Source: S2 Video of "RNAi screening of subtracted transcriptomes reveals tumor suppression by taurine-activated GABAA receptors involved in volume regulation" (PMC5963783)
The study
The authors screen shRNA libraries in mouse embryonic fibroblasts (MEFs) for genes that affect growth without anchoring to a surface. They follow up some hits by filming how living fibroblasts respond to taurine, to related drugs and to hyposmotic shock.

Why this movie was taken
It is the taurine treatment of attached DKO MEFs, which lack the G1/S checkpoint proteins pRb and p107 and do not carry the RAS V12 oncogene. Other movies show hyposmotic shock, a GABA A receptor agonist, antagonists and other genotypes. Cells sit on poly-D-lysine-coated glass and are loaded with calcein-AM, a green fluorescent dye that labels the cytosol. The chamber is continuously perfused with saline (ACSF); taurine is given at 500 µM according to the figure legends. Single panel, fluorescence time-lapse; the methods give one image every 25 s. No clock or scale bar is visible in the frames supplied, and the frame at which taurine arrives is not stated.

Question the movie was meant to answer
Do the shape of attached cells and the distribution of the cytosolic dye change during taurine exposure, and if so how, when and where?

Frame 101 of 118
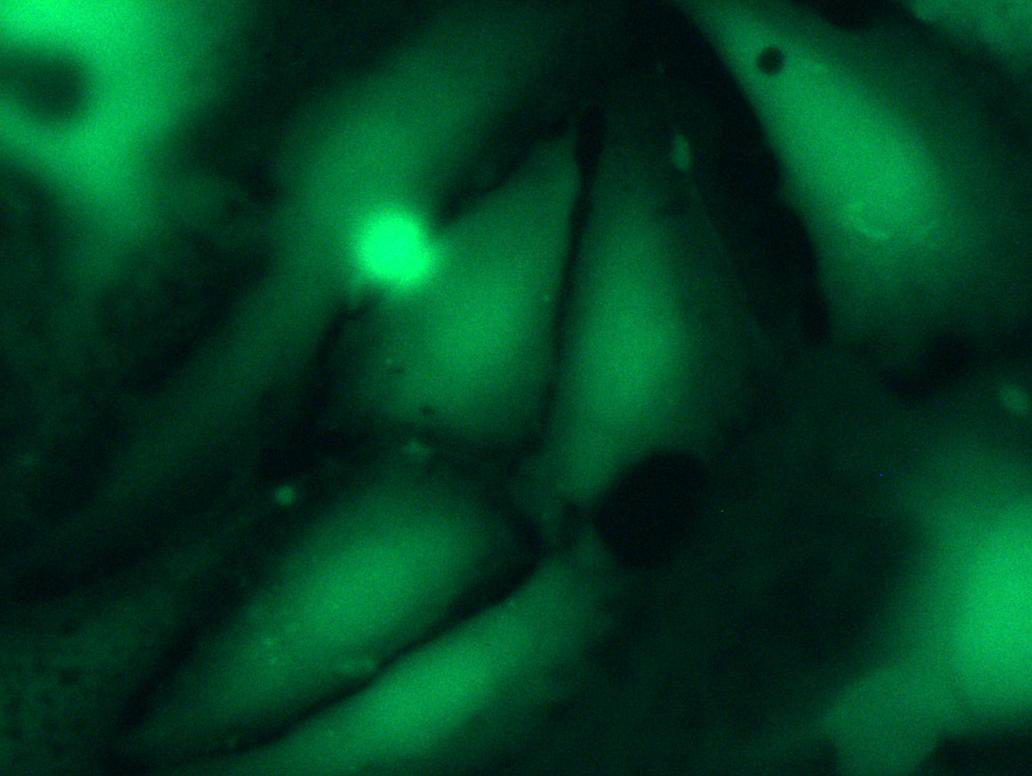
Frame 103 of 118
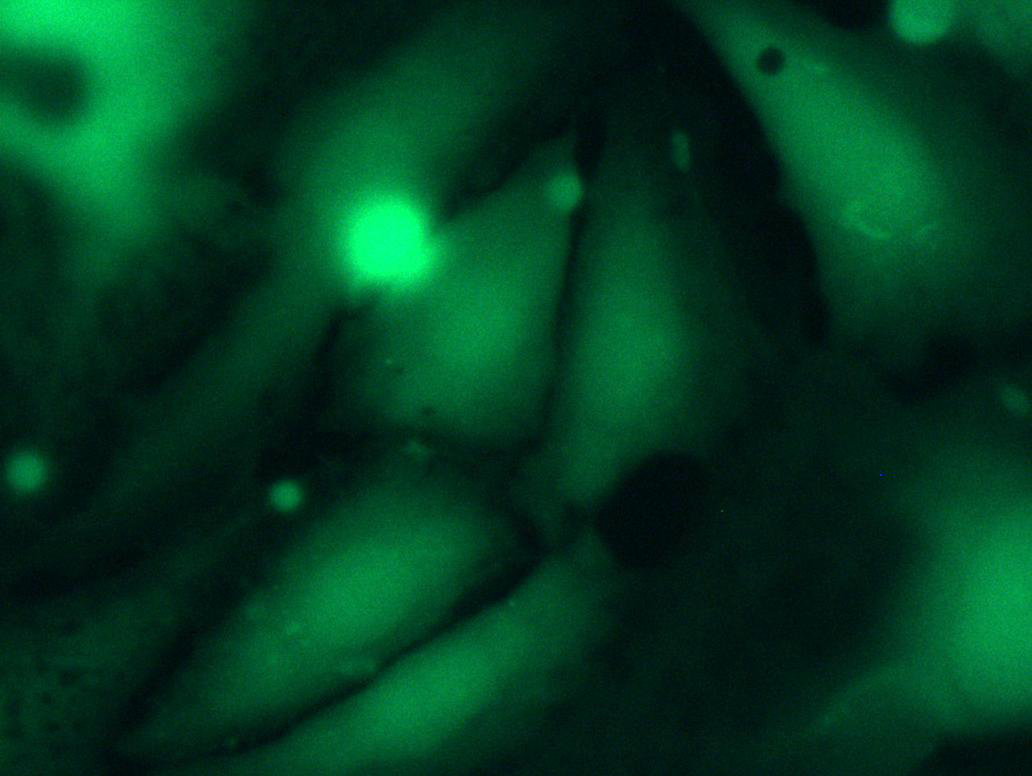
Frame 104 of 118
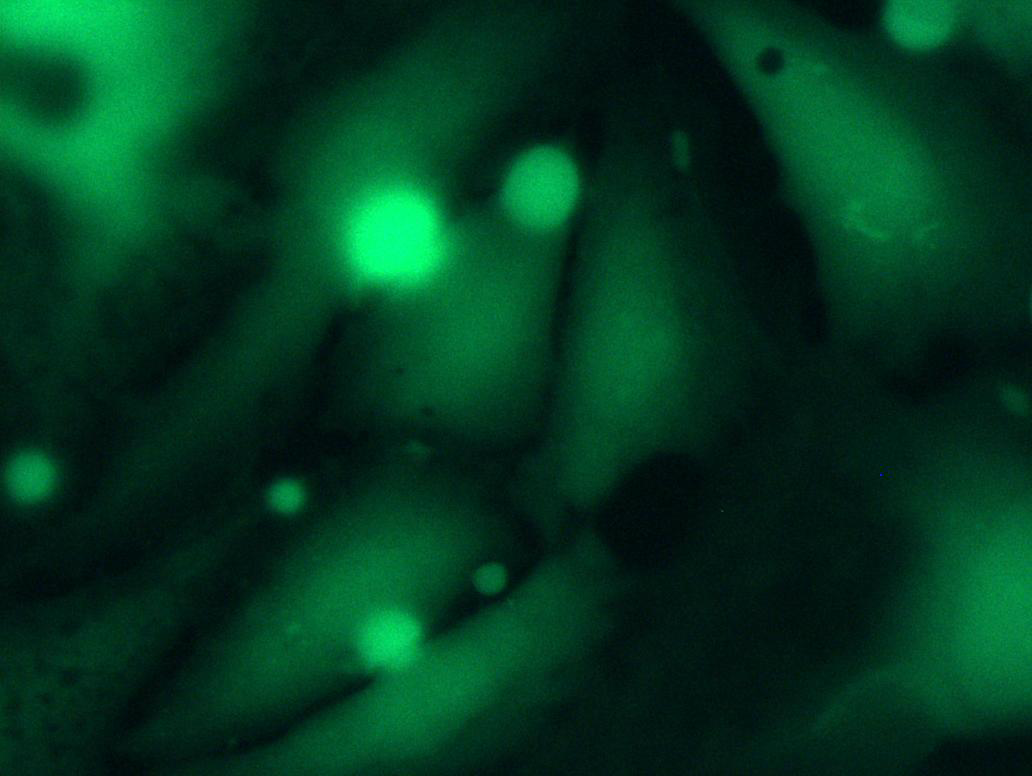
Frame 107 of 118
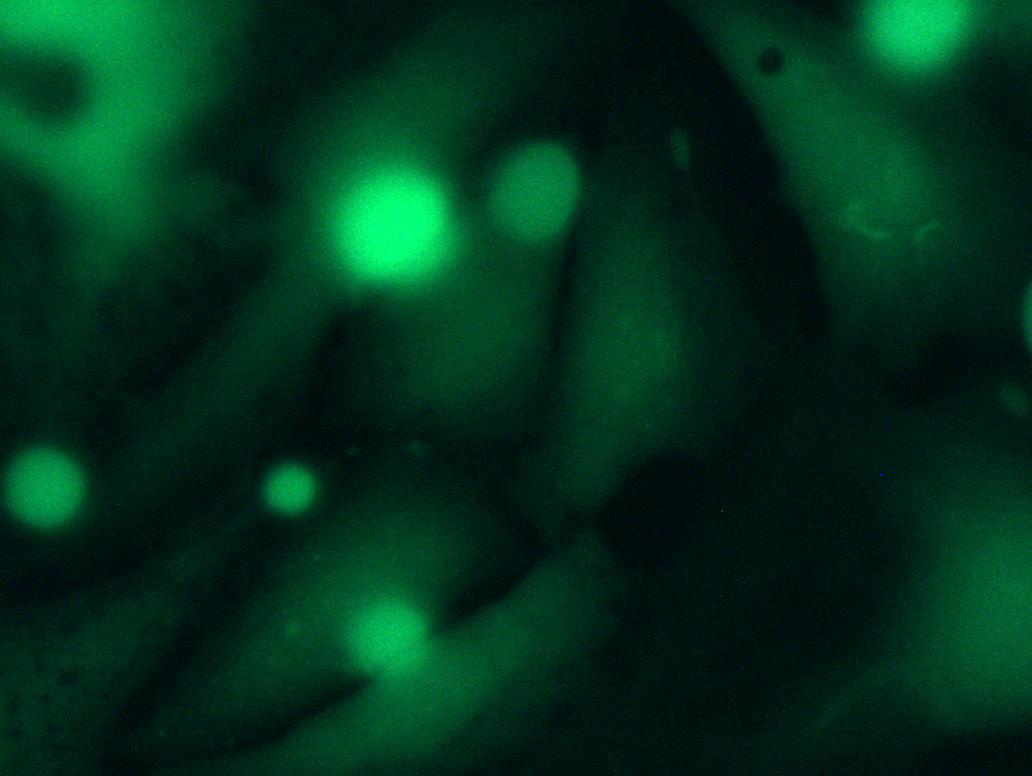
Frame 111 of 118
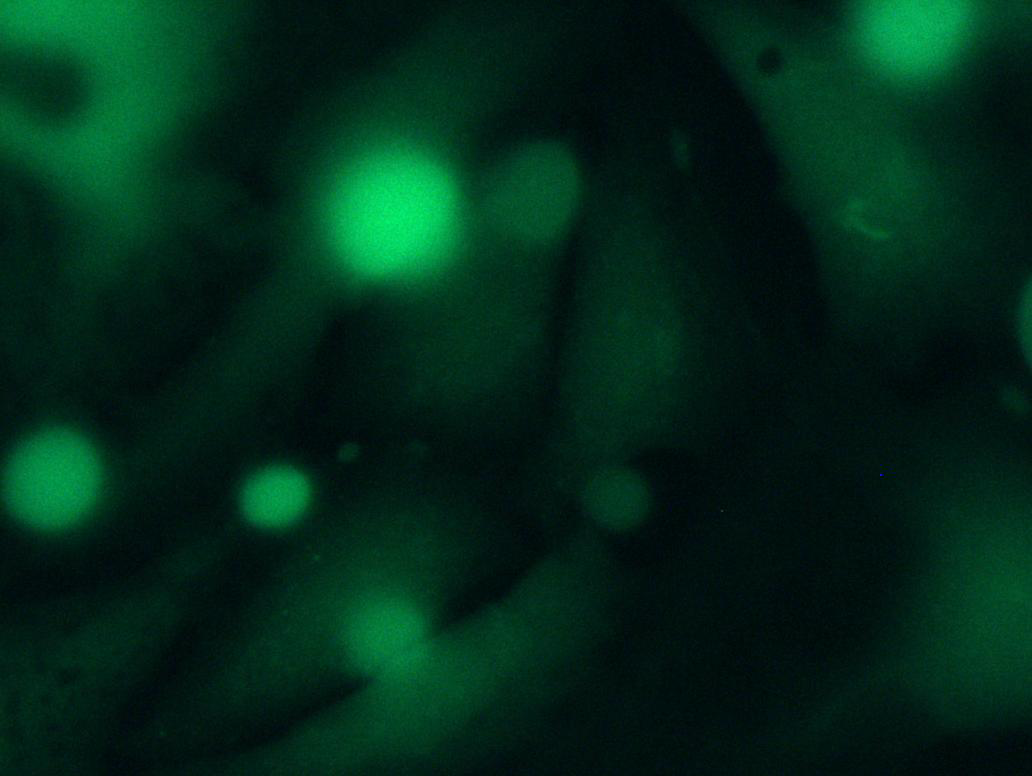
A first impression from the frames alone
Few, large, smooth, non-retracting balloons with body dye loss resemble lytic (oncotic) injury as much as regulated swelling. Frames: visible cells make one or a few spherical bulges, not crops of small ones; the large ones persist to frame 118 while bodies empty but keep their footprint. Established: ordinary contractile blebs usually retract within a minute or two, whereas persistent ballooning with loss of small dye is typical of failing membranes. Inference: the cells may have passed from osmotic stress into irreversible permeabilisation, so the end state could be early death and not a reversible volume response.

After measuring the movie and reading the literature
Taurine-treated cells balloon, then lose their dye
Late in one taurine film, cells push out large bubbles that are not seen to shrink, and all nine measured spots on cell bodies lose 61-88% of a dye that intact cells retain, which suggests leaky membranes; leakiness was not tested directly, and neither was death.

What decides between a living volume response and lytic injury is missing: no impermeant dye, washout, LDH, survival of the filmed cells or untreated illuminated field. Leakiness is therefore inferred and death untested.

What is seen is clear. Cells stay quiet for about 96 frames, then push out one or a few smooth spheres. All four large ones that could be followed grew or held size for 12-20 frames; one small bulge vanished. The film ends 5-8 minutes after the balloons appear, so 'never retract' is not shown. All nine measured body points then lost 61-88% of their dye, and the field total, balloons included, fell from 54.5 to 21.5. Fading before onset was 0.2-0.4% per frame.

The order is less tidy. In the upper-wedge cell, body plus balloon is unchanged when the balloon fills (407 to 412) and falls to 165 later. The two other boxes were already losing signal before their balloons. Balloons do not simply leak with bodies: two of seven lost more than half their peak brightness, five kept more.

Other movies support real, cell-level loss. With muscimol, five of five bodies kept 17-34%, one without an evident balloon. In the hyposmotic file two bright cells crash separately, one losing 62% with its balloon in five frames, the other 68% in two, while the left pair changed 5% and another cell 16%. That timing is hard to explain by lamp or focus. The gabazine and RASV12 movies show neither event, but they are single movies, and light may contribute.

My reading is ballooning, which in one cell first secludes dye as the authors say, plus loss of membrane barrier, not mentioned in the passages read. Channel exit of dye from living cells remains possible. Loss is gradual here, outlines remain, and a three-day count of about 78% of control (Fig 5D) argues against taurine killing most cells in culture. Leak during oncosis can be reversible at first.

Caution about the source: Fig 4B, labelled taurine at 45 min, visibly shows the field of the file labelled hyposmotic.

Ballooning with leak is known in oncosis and pyroptosis. What may be new is its appearance with GABA-A agonists in fibroblasts, in one taurine and one muscimol movie. Muscimol at 1 mM does the opposite in macrophages. Propidium iodide, washout at onset and an unexposed field would settle it.

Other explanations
1. Regulated volume seclusion in living cells (authors' view). For: upper-wedge dye conserved as its balloon fills; 5 of 7 balloons stay fairly bright; no response with gabazine or RASV12; Fig 5D. Against: field dye, balloons included, falls about 60%. As the whole story 0.12; as a first phase in some cells 0.5.
2. Calcein leaving through open anion channels or hemichannels of viable cells. For: gradual loss, outlines kept, dimming before or without a balloon in some cells. Against: two abrupt cell-by-cell drops in S1. Untested; 0.2.
3. Light injury of dye-loaded cells. For: repeated illumination, similar late onset in S2 and S3 (about frames 94-97), no untreated illuminated control among the listed movies. Against: S4 and S6 ran 121 and 117 frames without it, though brightness, crowding and exposure may differ. Sole cause 0.1; contributor 0.3.
4. Bleaching, lamp or focus. Pre-onset loss is slow; S1 cells fall at different times. Balloons rising out of focus may account for part of their own dimming. Sole cause under 0.03.
5. Dilution by swelling. Wide-field integrated light should be roughly kept (established optics; imaging mode inferred). Minor contributor.

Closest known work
Nearest opened: PMC3513597 (passages), a review of oncosis: swelling and membrane-cytoskeleton detachment give blebs, later rupture; permeability to propidium iodide can rise before rupture and is said to be reversible early. Same: ballooning with leak. Differs: trigger (ATP depletion, TRPM4) and cells.
PMC5963783 (source, passages and Figs 4-5): same balloons; differs in no dye-loss measure and in reading them as volume seclusion.
PMC8293990 (opened, passages): pyroptosis model with swelling, blebbing, raised chloride and PI uptake; stabilising the cytoskeleton reduced blebs but not permeabilisation. Differs in trigger and has PI/LDH.
PMC10556065 (opened, passages): 1 mM muscimol prevents pyroptotic lysis and NINJ1 oligomerisation in macrophages, not altered by GABA-A antagonists. Opposite direction; the source used 100 uM by its legend.
Abstract only, not opened: PMC6640595 (chloride influx in acid-induced HeLa necrosis), PMC3758302 (swelling and blebbing as distinct steps in neurons).
Left as possibly new: net dye loss with GABA-A agonists in fibroblasts, in one taurine and one muscimol movie of attached cells.

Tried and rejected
My first draft said most balloons lose most of their dye and that body and balloon leak together; the counts (2 of 7 balloons lose more than half) do not support that and it is withdrawn. 'Dye is conserved first' is narrowed to one cell in this movie (1 of 3 boxes).
Tracking: values before a balloon appears lock onto the cell body; upper-wedge tracking stopped after 108; the large S1 balloon's 84 px at frame 33 is unreliable because it is nearly empty. S1 frame 34 to 35 dims the whole field (possible gap or splice) and is not used. S8 rates not used because of saturation and jumps at frames 21 and 93. Phototoxicity search gave general papers, none opened; hepatocyte-bleb and hypotonic-MEF searches gave no close match.

